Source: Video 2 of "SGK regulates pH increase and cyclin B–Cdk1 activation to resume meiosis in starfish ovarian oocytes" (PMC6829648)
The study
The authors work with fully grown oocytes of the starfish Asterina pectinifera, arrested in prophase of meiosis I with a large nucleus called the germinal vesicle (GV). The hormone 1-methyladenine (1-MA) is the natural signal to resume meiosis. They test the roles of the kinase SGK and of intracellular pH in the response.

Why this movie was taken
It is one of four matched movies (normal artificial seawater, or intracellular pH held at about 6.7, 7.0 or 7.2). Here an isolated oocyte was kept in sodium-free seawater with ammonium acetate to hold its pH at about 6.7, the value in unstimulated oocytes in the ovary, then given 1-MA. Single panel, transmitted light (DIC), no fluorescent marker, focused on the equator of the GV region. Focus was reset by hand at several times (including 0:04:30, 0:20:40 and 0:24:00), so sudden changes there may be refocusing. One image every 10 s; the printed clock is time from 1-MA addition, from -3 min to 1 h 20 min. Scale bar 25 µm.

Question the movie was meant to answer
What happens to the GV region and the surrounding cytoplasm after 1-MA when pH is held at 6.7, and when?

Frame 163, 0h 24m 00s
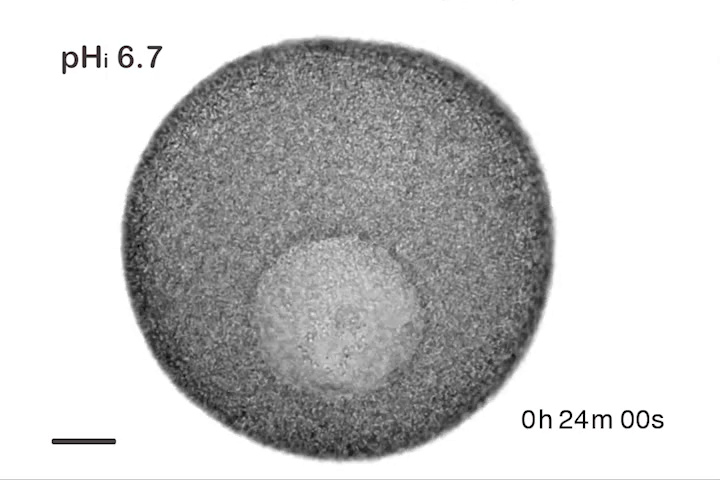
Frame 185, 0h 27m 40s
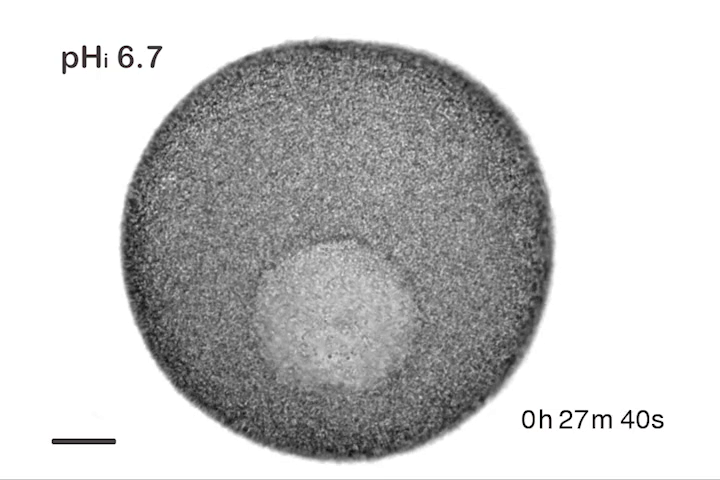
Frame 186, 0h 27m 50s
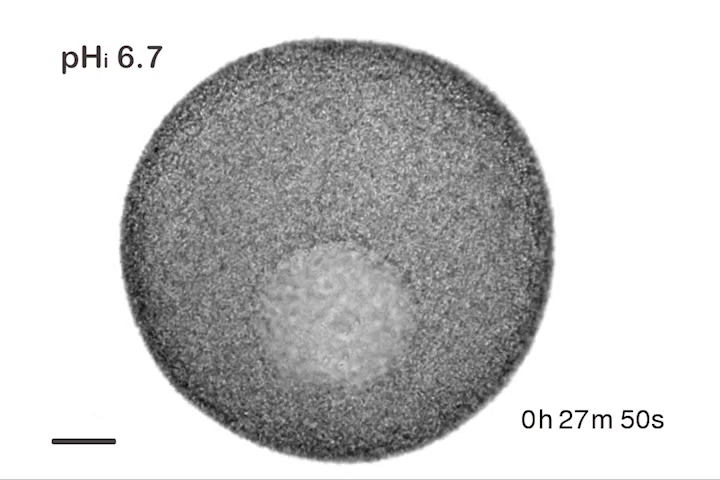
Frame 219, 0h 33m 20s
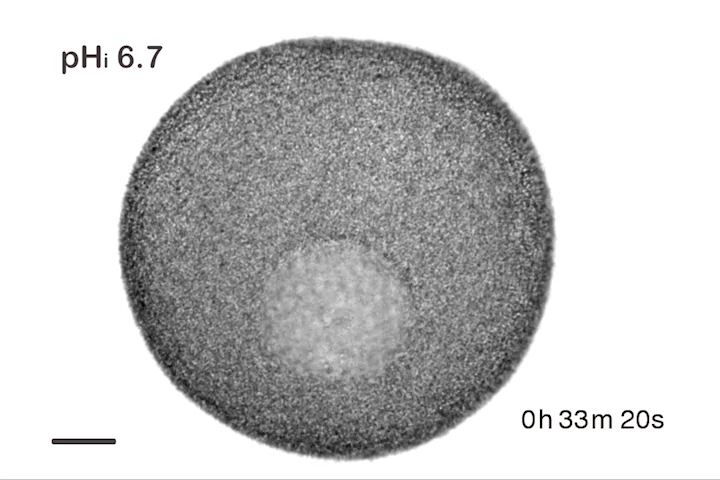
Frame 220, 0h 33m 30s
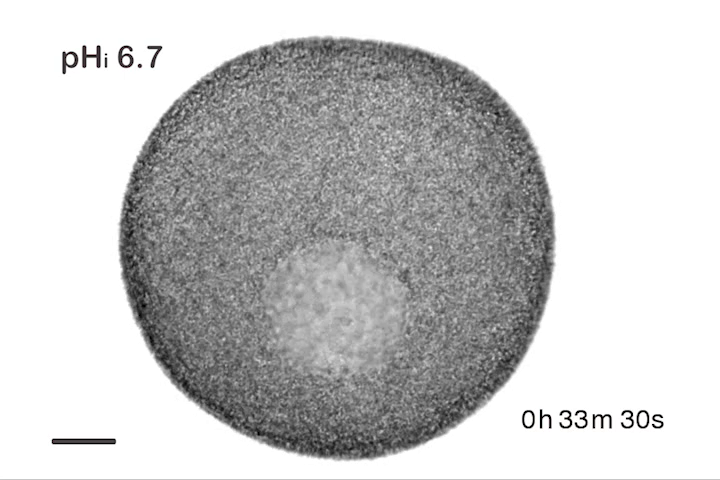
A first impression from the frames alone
Nuclear contents exclude yolk for about an hour after the envelope edge is lost. Frames: no continuous envelope line can be followed from 20:40, yet a clear mass persists to 1:20:00, shrinking from about 60 to 42 µm. No yolk front crosses it. The notes say the matched oocytes at higher pH were invaded far earlier. Inference: loss of the envelope edge and mixing of the two compartments are separable, and mixing has a pH-sensitive step. Candidates are a pH-stabilised nucleoplasmic gel, residual lamina or membrane acting as a sieve, failed active stirring, or cytoplasm too stiff to flow inward.

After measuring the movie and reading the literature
Acid oocytes keep a yolk-free nuclear remnant
When a starfish egg cell was held at acid pH, its nucleus lost its smooth edge on cue, but yolk granules still had not filled the centre of the old nuclear space an hour later; the source paper already states and shows this.

When a starfish oocyte resumes meiosis its large nucleus breaks down and yolk granules normally fill the space. The reader noticed that at internal pH 6.7 the old nuclear region stays clear for an hour after its smooth edge is lost. This is real in the one oocyte filmed at that pH. From 24 min to the end the region shrinks from about 52 to 38-40 µm, contrast stays at about 0.31-0.38 after 29 min, and core texture never stays above half the cytoplasmic value. The same measurement detects invasion in 3 of 3 other movies: texture stays above 0.6 from 28 min in seawater, 30 min at pH 7.2 and 36 min at pH 7.0, where a trace remains. Shrinkage occurs within 7 of 7 refocus-free stretches, so refocusing does not explain it.

Two points need narrowing. Granules do advance from the edge, so the clear volume falls to about 40-45%; only the core is spared. And the movie shows loss of a smooth edge, not loss of membrane or lamina. The reader's inference that breakdown and mixing are separable is therefore only partly supported by this movie.

The finding is in the source paper. Fig. 5's title and text report blocked, stalled invasion at 6.7, and Fig. 5C shows these movies. Fig. S4 z-stacks at 83 min after breakdown remove the focal-plane objection. Fig. S3 reports a normal-looking nuclear edge at breakdown at every pH. Figs. S1B and S2 show that the clamp holds and Cdk1 activity is sustained.

The cause is untested here, because nothing is labelled. In other, fixed oocytes at 6.7 a nuclear actin mesh and rim persist for 20-60 min and chromosome gathering is slow; stabilised mesh is known not to contract. I favour an actin barrier (about 50%) over the authors' incomplete envelope fragmentation (about 35%), and they may act together. One measurement goes against a simple contraction account: the core is nearly still at 6.7, but it is also nearly still at 7.0 just before granules enter.

The only addition is a time course. In 3 of 3 permissive movies the core fills when the region is about 40 µm wide; at 6.7 it reaches that size at 68.5 min and stays clear for the remaining 11 min. In seawater the two parts overlap, 11 min may be too short, and there is one oocyte per condition, so this is a weak lead. Marking actin, lamin and membrane at 6.7, and raising pH late, would test it.

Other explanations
1. Incomplete nuclear envelope fragmentation, membrane or lamina acting as a sieve (about 35%; overlaps with the first). The authors' suggestion. For: the Fig. 7A rim follows the GV boundary; fragments stay intact long after NEBD when the actin shell is blocked (PMC7028370). Against: actin shell forms at 6.7 (Fig. 6); GV rim at GVBD looks normal (Fig. S3). DIC cannot detect residual membrane: only loss of the smooth edge is seen.
2. Passive nucleoplasmic gel or stiff cytoplasm (about 12%). For: static core. Against stiff cytoplasm: outer granules drift inward at 0.03-0.1 µm/min. Gel: untested.
3. Low Cdk1 activity or failed clamp (about 2%). Against: Fig. S2B shows H1 kinase activity at 6.7 as high as in the others and sustained to 80 min; Fig. S1B shows pH flat at about 6.7 for 80 min (batch measurements, not this oocyte).
4. Focus artefact (about 1%). Against: Fig. S4 z-stack at 83 min after GVBD shows the clear region through several planes.

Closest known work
NEAREST: PMC6829648 (source, opened): same oocytes, same result, same separation of GVBD from invasion. Left as new: only a time course of edge and core texture.
- PMC5788506 (opened, passages): nuclear F-actin mesh contracts by disassembly; stabilising it stops contraction. No pH clamp, and no granule exclusion in the passages read.
- PMC7028370 (opened, passages): actin shell ruptures the envelope; without it membrane fragments persist. Different perturbation.
- PMC10000582 (opened, passages): Astropecten GVBD in pH 6.8 seawater resembles controls; fails at pH 9. External pH, no ammonium acetate clamp.
- PMC10669828 (opened, passages): uses intermixing as the sign of GVBD; not pH.
- PMC6080919 (abstract only): actin patches on chromosomes.

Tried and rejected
- First segmentation underestimates the intact GV (dark cortex in the reference ring), so its pre-GVBD diameters were not used; contrast before GVBD at 6.7 is affected too.
- Angular edge method fails before GVBD and in the ASW movie (zeros, large spread); used only for the 6.7 edge after GVBD.
- Texture in defocused stretches of the main movie rejected.
- Core contraction as the pH-sensitive step: not supported as sufficient, because pH 7.0 is also static before invasion.
- Shrinkage as a refocus artefact: rejected, since slopes are negative in 7 of 7 refocus-free stretches.
- Searches found no second pH-clamp case; the search covers only open titles and abstracts.

